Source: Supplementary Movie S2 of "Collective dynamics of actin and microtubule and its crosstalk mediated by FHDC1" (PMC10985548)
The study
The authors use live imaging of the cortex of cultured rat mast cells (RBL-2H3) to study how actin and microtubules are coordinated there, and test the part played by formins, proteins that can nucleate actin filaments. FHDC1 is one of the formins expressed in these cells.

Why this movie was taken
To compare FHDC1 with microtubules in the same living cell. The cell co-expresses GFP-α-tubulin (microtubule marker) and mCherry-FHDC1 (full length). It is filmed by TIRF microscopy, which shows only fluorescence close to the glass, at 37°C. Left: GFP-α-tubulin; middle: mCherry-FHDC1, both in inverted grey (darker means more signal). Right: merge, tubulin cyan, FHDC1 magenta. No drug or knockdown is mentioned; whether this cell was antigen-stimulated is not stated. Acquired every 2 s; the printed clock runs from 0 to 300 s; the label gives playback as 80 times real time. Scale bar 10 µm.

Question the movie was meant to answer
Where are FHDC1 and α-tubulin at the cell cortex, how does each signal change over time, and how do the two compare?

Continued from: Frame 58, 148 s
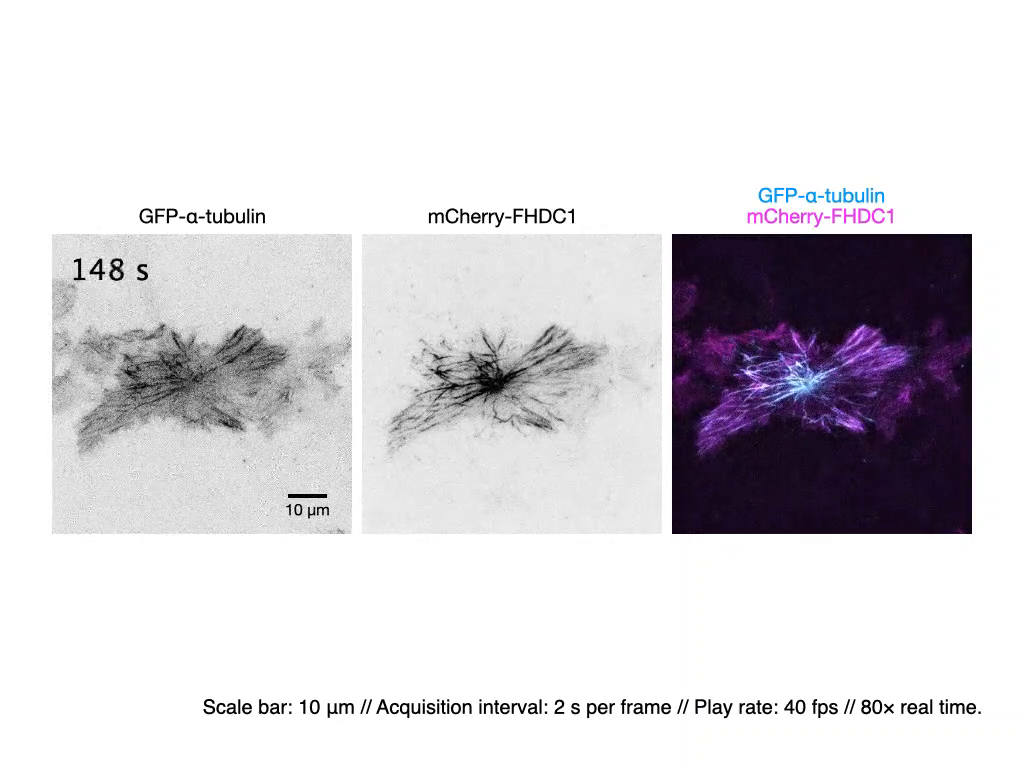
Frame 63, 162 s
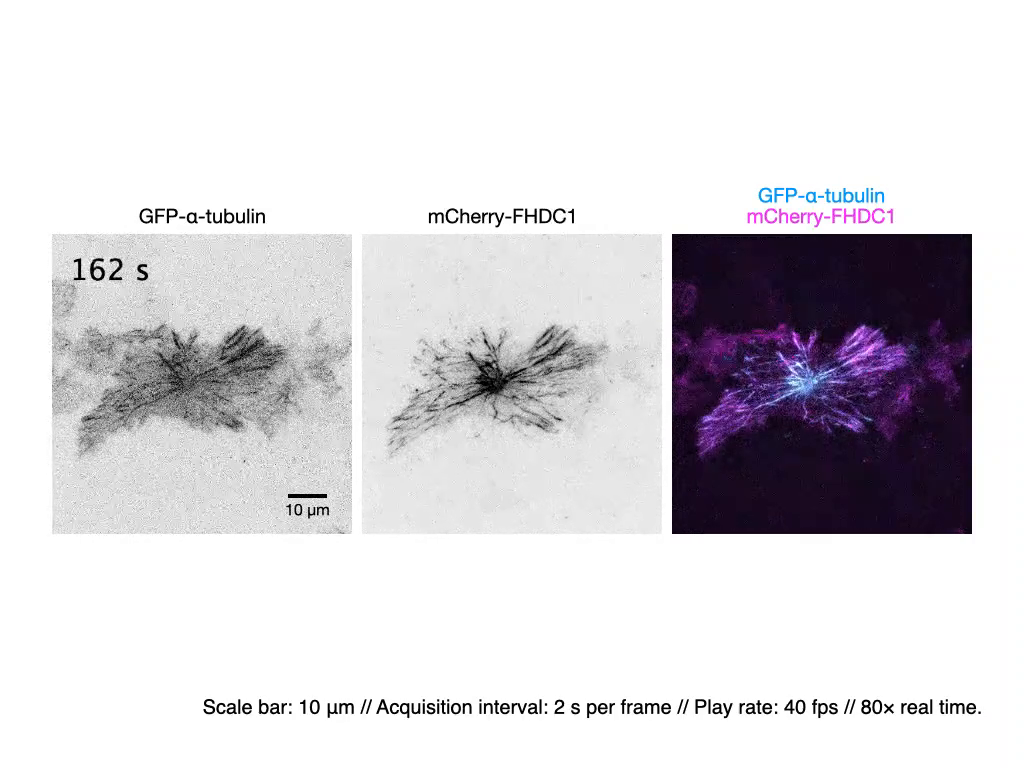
The microtubule array loses cortical contact in a zone that spreads around the hub from the upper side toward the lower lobe. Contact is lowest nearest the upper margin at about 154 s and progressively later round the hub, and by 162 s the hub-side strands of the lower lobe have dropped by nearly a fifth. Dense, branched strands give way to finer, separate, partly broken spokes, with a few thick stubs kept near the hub. These microtubules have probably unbundled or lifted, but shrinkage cannot be excluded. The flank partly recovers: some straighter spokes extend from the hub toward its surviving outer cluster, which itself thins a little, and the wavy strand below the hub persists. This supports the earlier view that inner parts had lifted or buckled rather than whole microtubules being lost.

A loss that travels from sector to sector is what a moving cortical wave would produce; a slight tilt should change all these sectors at once, so tilt becomes less likely as the main cause. The upper-lobe bundles have stayed strong since about 130 s, with no trough near 150-160 s, which further weakens my suggested single rhythm. FHDC1 and tubulin show the same spreading loss along the clearest strands, with no visible separation.

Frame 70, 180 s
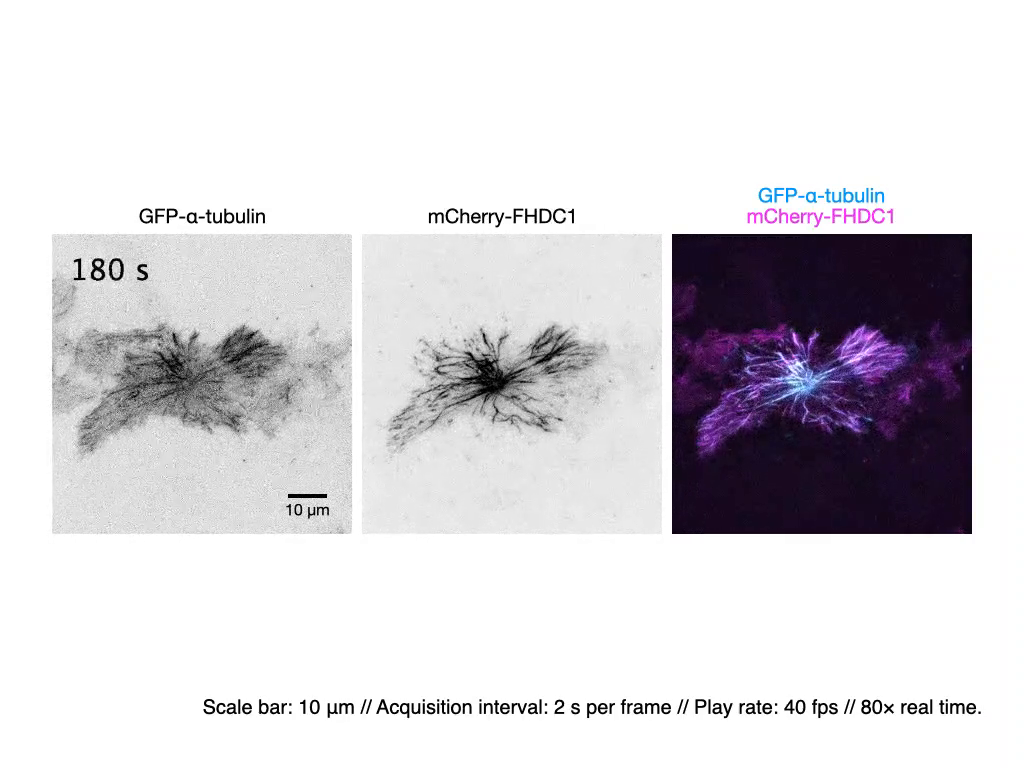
The microtubule array recovers contact around much of the hub: the upper side, the lower lobe's inner strands and the flank all strengthen. The zone of weak contact, which had spread from the upper side, reaches the lower lobe by about 170 s, having moved around the hub at roughly 0.8 µm/s, and recovery follows behind it. By 176-180 s, thicker strands, several curved or looped, fill the upper side out from its surviving stubs. On the flank, hub-side strands thicken and the wavy strand below the hub becomes more prominent, so these microtubules gain contact while still bent. The upper lobe's dense outer bundle reaches its strongest contact so far, but its hub-side strands stay thinner.

The ordered loss and recovery fit a travelling cortical disturbance better than tilt, which also would not readily bend straight filaments, so forces within the cell probably contribute. In other cells, microtubules held laterally by neighbouring filaments buckle in short waves under compression (PMC3187798). The quick return on the upper side fits re-contact or rebundling, though some growth remains possible. Recovered strands appear in both markers, so FHDC1 seems to remain on bent as well as straight microtubules, with no visible lead or lag.

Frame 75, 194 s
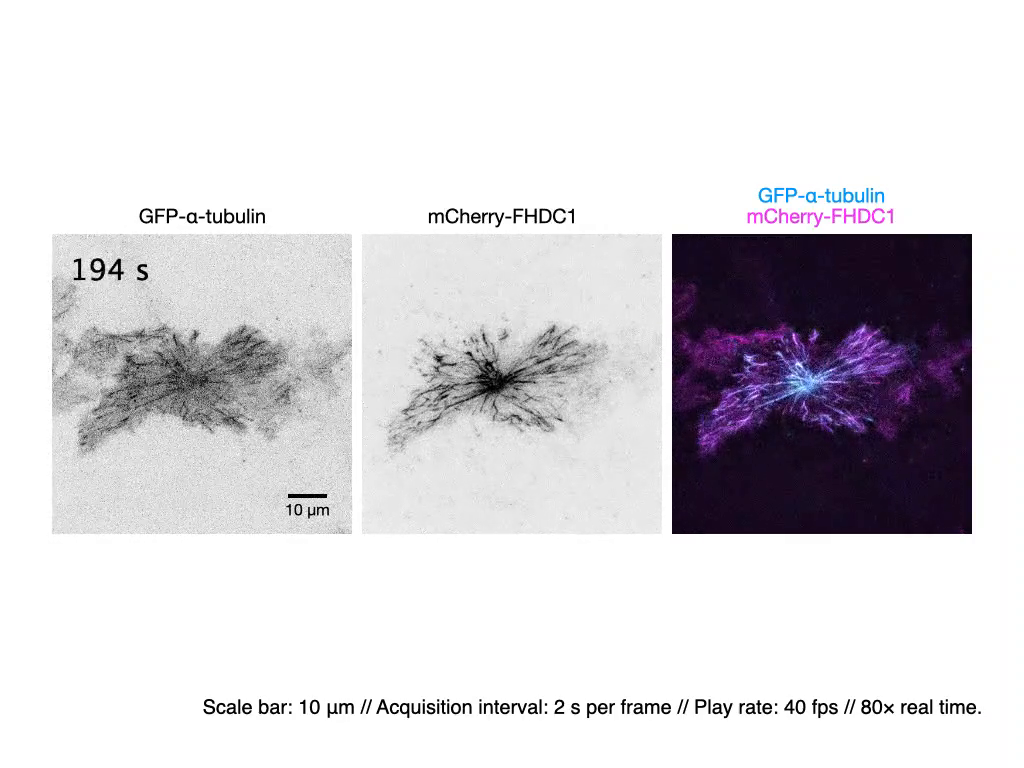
The microtubule array loosens in the upper lobe and above the hub, while its hub stays against the ventral cortex. The upper lobe's dense outer bundle thins progressively from about 186 s and loses about a fifth of its signal, leaving finer, separate strands that still run back to the hub. Here the outer part weakens while inner strands persist, the reverse of the earlier losses, so unbundling or lifting remains likely but plus-end shrinkage is harder to dismiss. Above the hub, the thick curved strands shrink to stubs and isolated fragments, probably segments still touching the membrane.

On the flank, the hub-side strands become finer again while the outer cluster and the wavy strand below the hub persist, so the buckling is not clearly released. Mid-lobe strands stay clear or strengthen slightly in the lower lobe, arguing against uniform focus loss.

The main strands remain shared, but a fine fibrous band along the upper margin is clear only in the panel labelled tubulin. The merge assigns it to FHDC1, but if the panel label is right it is probably microtubules with little FHDC1, perhaps in a neighbouring cell.

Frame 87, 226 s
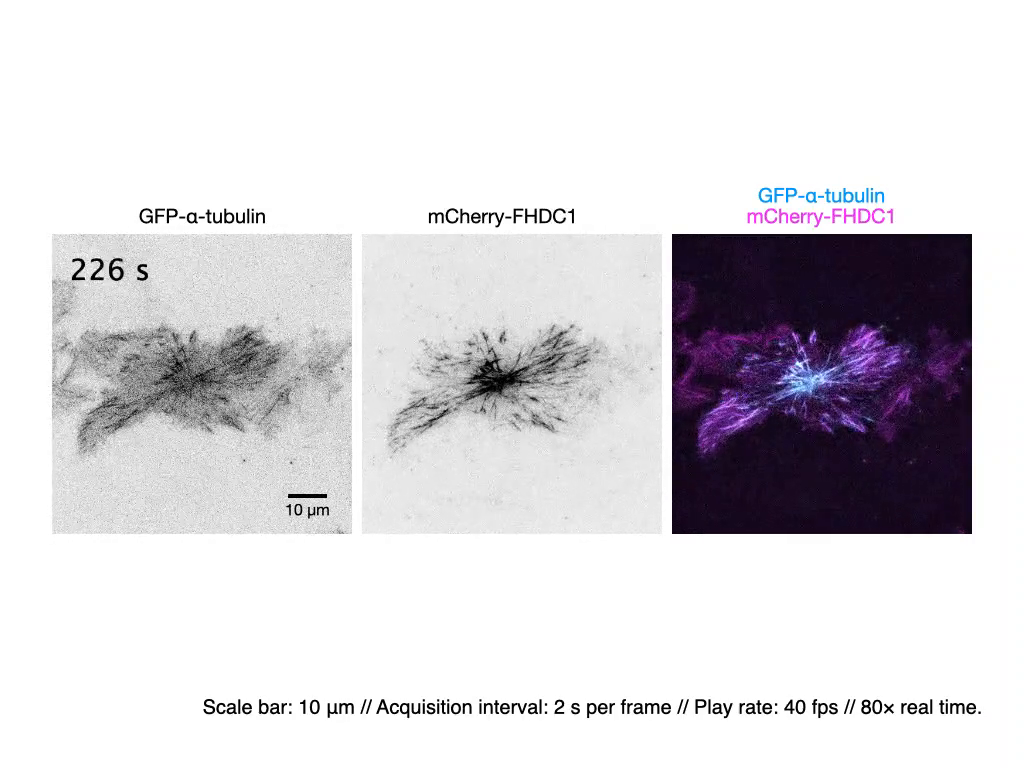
The microtubule array tightens into a dense, tangled zone beside its hub, while contact is lost progressively from the side above the lower lobe. From about 200 s spokes there fade, and the loss spreads slowly toward the lower lobe. The lower lobe's inner strands first align into a coarser bundle, strongest at about 212-216 s, then weaken by about a fifth by 226 s while their outer segments stay dense. From about 210 s, thick, kinked strands gather just above the hub, and isolated segments farther out give way to short, fine spokes. Microtubules there may be drawn inward and buckled by motors or cortical flow, although inner segments could simply be settling onto the membrane. Strands into the upper lobe are sharper again by 226 s, so its earlier thinning was reversible, which makes lasting plus-end loss less likely.

On the flank, inner spokes shorten or break while outer segments persist, again fitting lifting or bending. The spreading loss resembles the earlier sweep around the hub but is slower. Both markers share it and the main strands. Near the margin, faint fibrous signal appears only in the panel labelled tubulin; if that label is right, these are microtubules without clear FHDC1, or belong to neighbouring cells.

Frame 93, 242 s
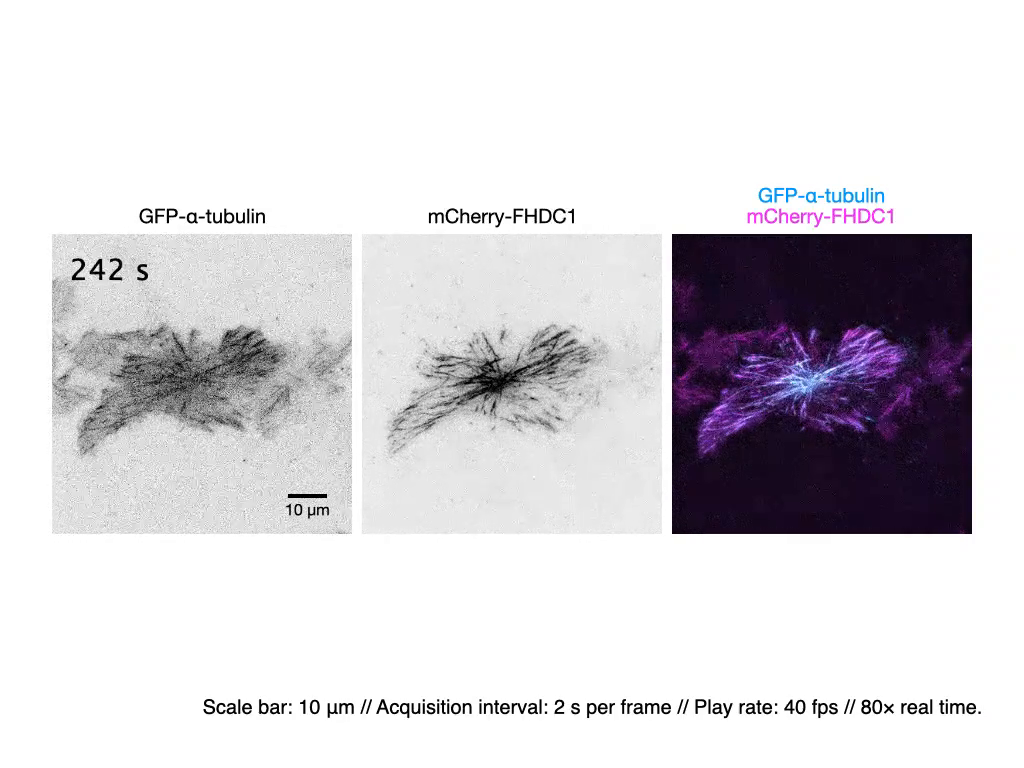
The microtubule array opens out from the tangle beside its hub and regains longer contact with the ventral cortex on several sides. The kinked strands above the hub separate gradually, and by about 236-242 s straighter spokes run from there toward the upper margin and the side above the lower lobe. This fits release of buckled filaments, perhaps as motor or cortical forces ease, and it makes the inward gathering I suggested look transient. Plus-end growth could lengthen some spokes, but no tips can be followed.

Strands into both lobes become coarser and more continuous, so the upper lobe's recovery continues. On the flank, in contrast, inner spokes stay sparse and the outer cluster thins by 242 s, so contact is still uneven; lifting, tilt or some shrinkage could each contribute.

The newly clear spokes appear in both markers, as expected if FHDC1 stays on microtubules as they straighten. The upper marginal band remains clear only in the panel labelled tubulin, so its identity is still unresolved.

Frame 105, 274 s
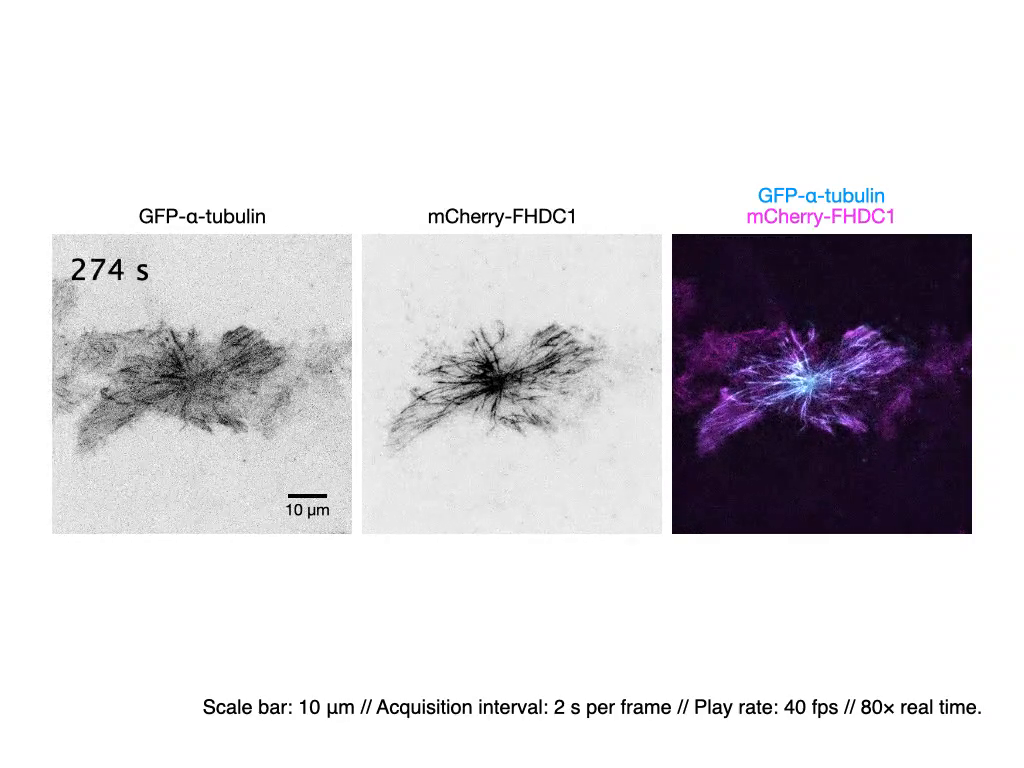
The microtubule array withdraws from the distal lower lobe and concentrates its cortical contact around the hub, toward the upper margin and over the flank. The upper-lobe bundle first loses hub-side signal, so a gap separates hub and bundle by about 258 s while its outer part stays dense. From about 264-268 s one edge of the fan reconnects and holds to 274 s, while the upper edge remains detached. This intact outer segment again fits lifting or splaying better than plus-end shrinkage. The lower lobe's outer strands fade by about a fifth, where shrinkage is harder to exclude, while its inner strands dip near 262 s and recover.

Above the hub, thick straight spokes strengthen toward the upper margin, especially from 268 s; re-contact, bundling or growth could each contribute. Below it, spokes spread across the flank and its outer cluster darkens, so a sector that had been sparse at 242 s regains contact; some strands are curved, probably because they are buckling. Such local exchange is hard to produce by tilt alone.

Both markers share the strengthened spokes. The lower lobe keeps its diffuse signal in the panel labelled tubulin as its strands fade, so the membrane there probably remains near the glass while microtubules leave.

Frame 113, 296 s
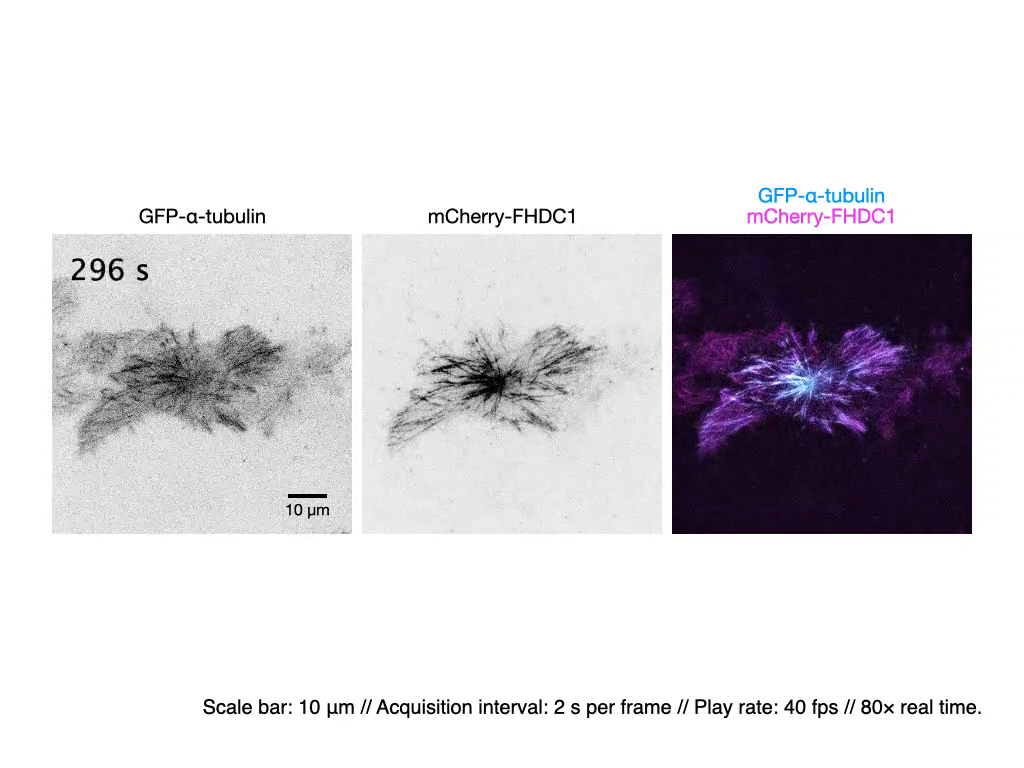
The microtubule array shifts its cortical contact toward the side above the lower lobe. The thick spokes above the hub persist until about 284 s, then thin and break into short stubs and fragments by 292-296 s, so their strengthening was transient. Strands toward the side above the lower lobe become coarser. The lower lobe's hub-side strands peak at about 286 s and then lose about a quarter of their signal within 10 s. Flank spokes reach the outer cluster most clearly at about 280-284 s, as if buckled microtubules there had settled back, then weaken slightly. The upper-lobe bundle thins along its length, but its outer segments still outlast the hub-side strands, which fits lifting or splaying better than plus-end shrinkage.

Across the movie, the array repeatedly changes contact sector by sector within a nearly fixed cell outline. Each sector falls and recovers several times without one shared rhythm, and some losses sweep around the hub, as a travelling cortical wave would cause. In companion cells, microtubule loss follows N-WASP patches, but here cortical actin is unlabelled and its role untested. The clearest strands are still shared, supporting FHDC1 on the microtubule lattice; the diffuse pool is probably tubulin if the panel labels are right.

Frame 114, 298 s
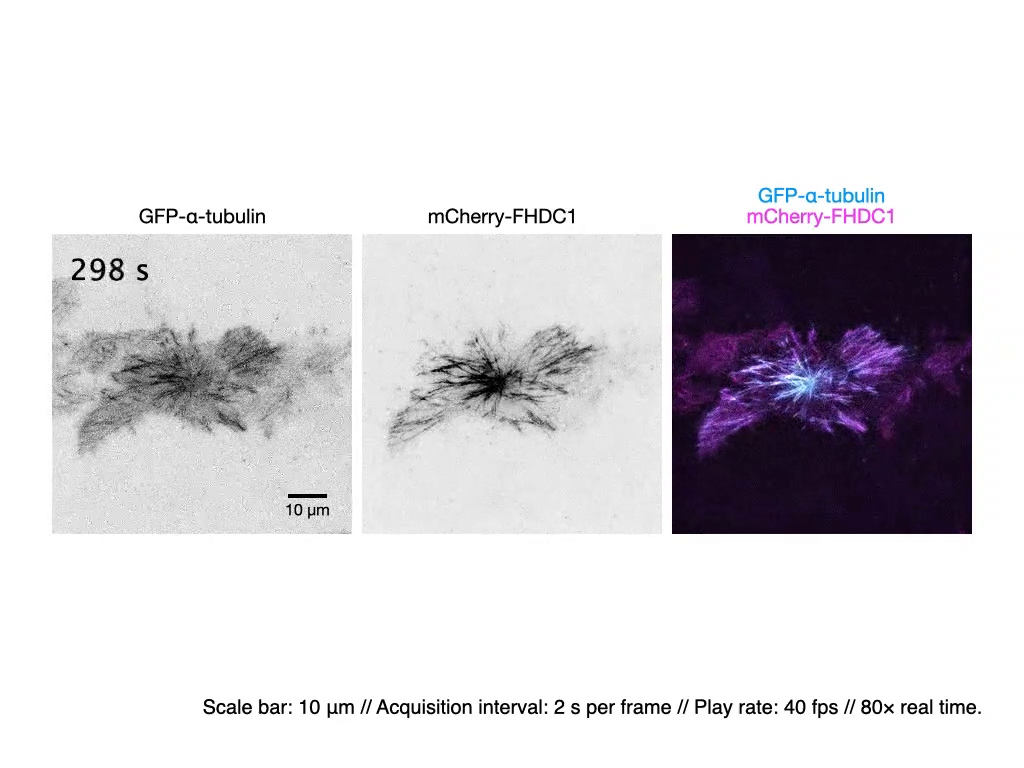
The microtubule array keeps the arrangement it had reached by 296 s: over these 2 s the coarse strands beside the hub, the dense outer part of the upper-lobe bundle, the flank's outer cluster and the short stubs above the hub all stay in place. Small differences in strand intensity are no larger than frame-to-frame flicker, so I would not call any of them an event.

This fits the earlier pattern, in which sectors usually gained or lost cortical contact progressively over several seconds or more rather than in single steps. It does not show that the polymer is static, because a plus end growing at rates typical of other cells would add only about half a micrometre in this time, hard to follow among crowded strands. The two markers still share the main strands, consistent with FHDC1 on the microtubule lattice, but exchange of FHDC1 molecules on and off it would be invisible here.

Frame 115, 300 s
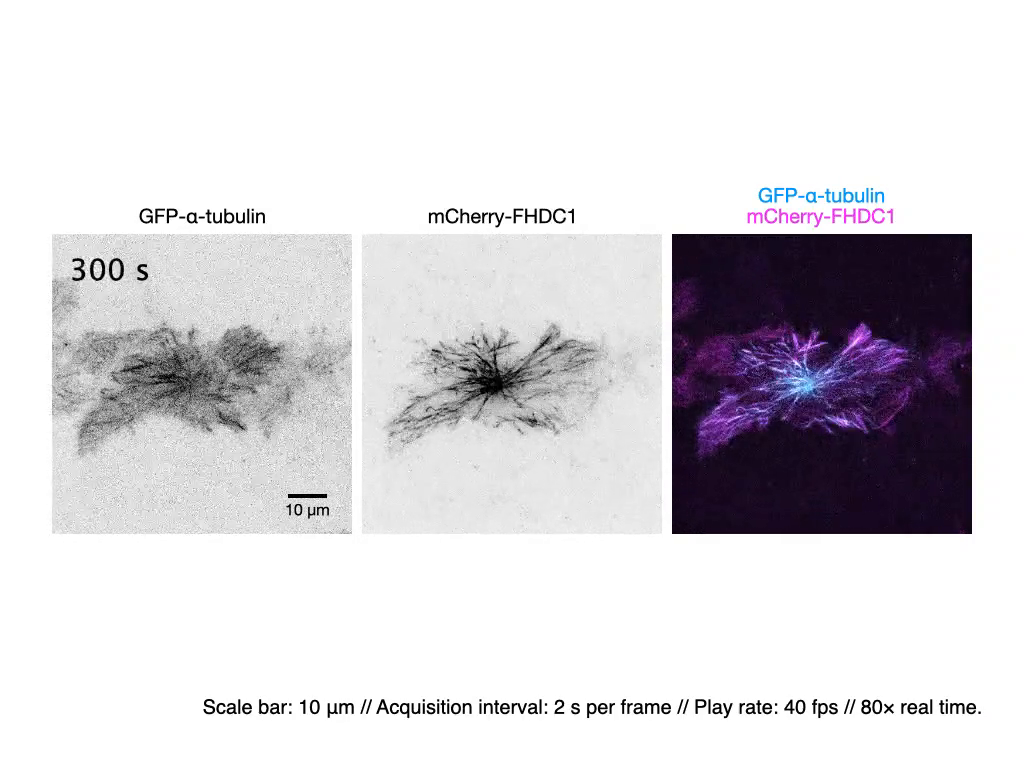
The microtubule array appears to regain long cortical contact in one 2 s step, but this is a jump in the recording, not biology. In the panel labelled FHDC1, strands now join the hub to both lobes, forked spokes replace the stubs above it, and strands beside the hub become finer; this is the pattern the cell had at 0 s. The merge has likewise gone back to 0 s in both markers, while the panel labelled tubulin continues from 298 s. Spokes several micrometres longer could not arise by plus-end growth in any case, which adds about 0.6 to 1.1 µm in this time in RBL-2H3 cells (PMC8939832 and a companion recording).

Set side by side, the two single-marker panels could look like FHDC1 separating from microtubules. They no longer show the same time point, so no such separation can be read, and 298 s is the last time at which the two markers can be compared. The movie up to then still supports FHDC1 on the microtubule lattice.

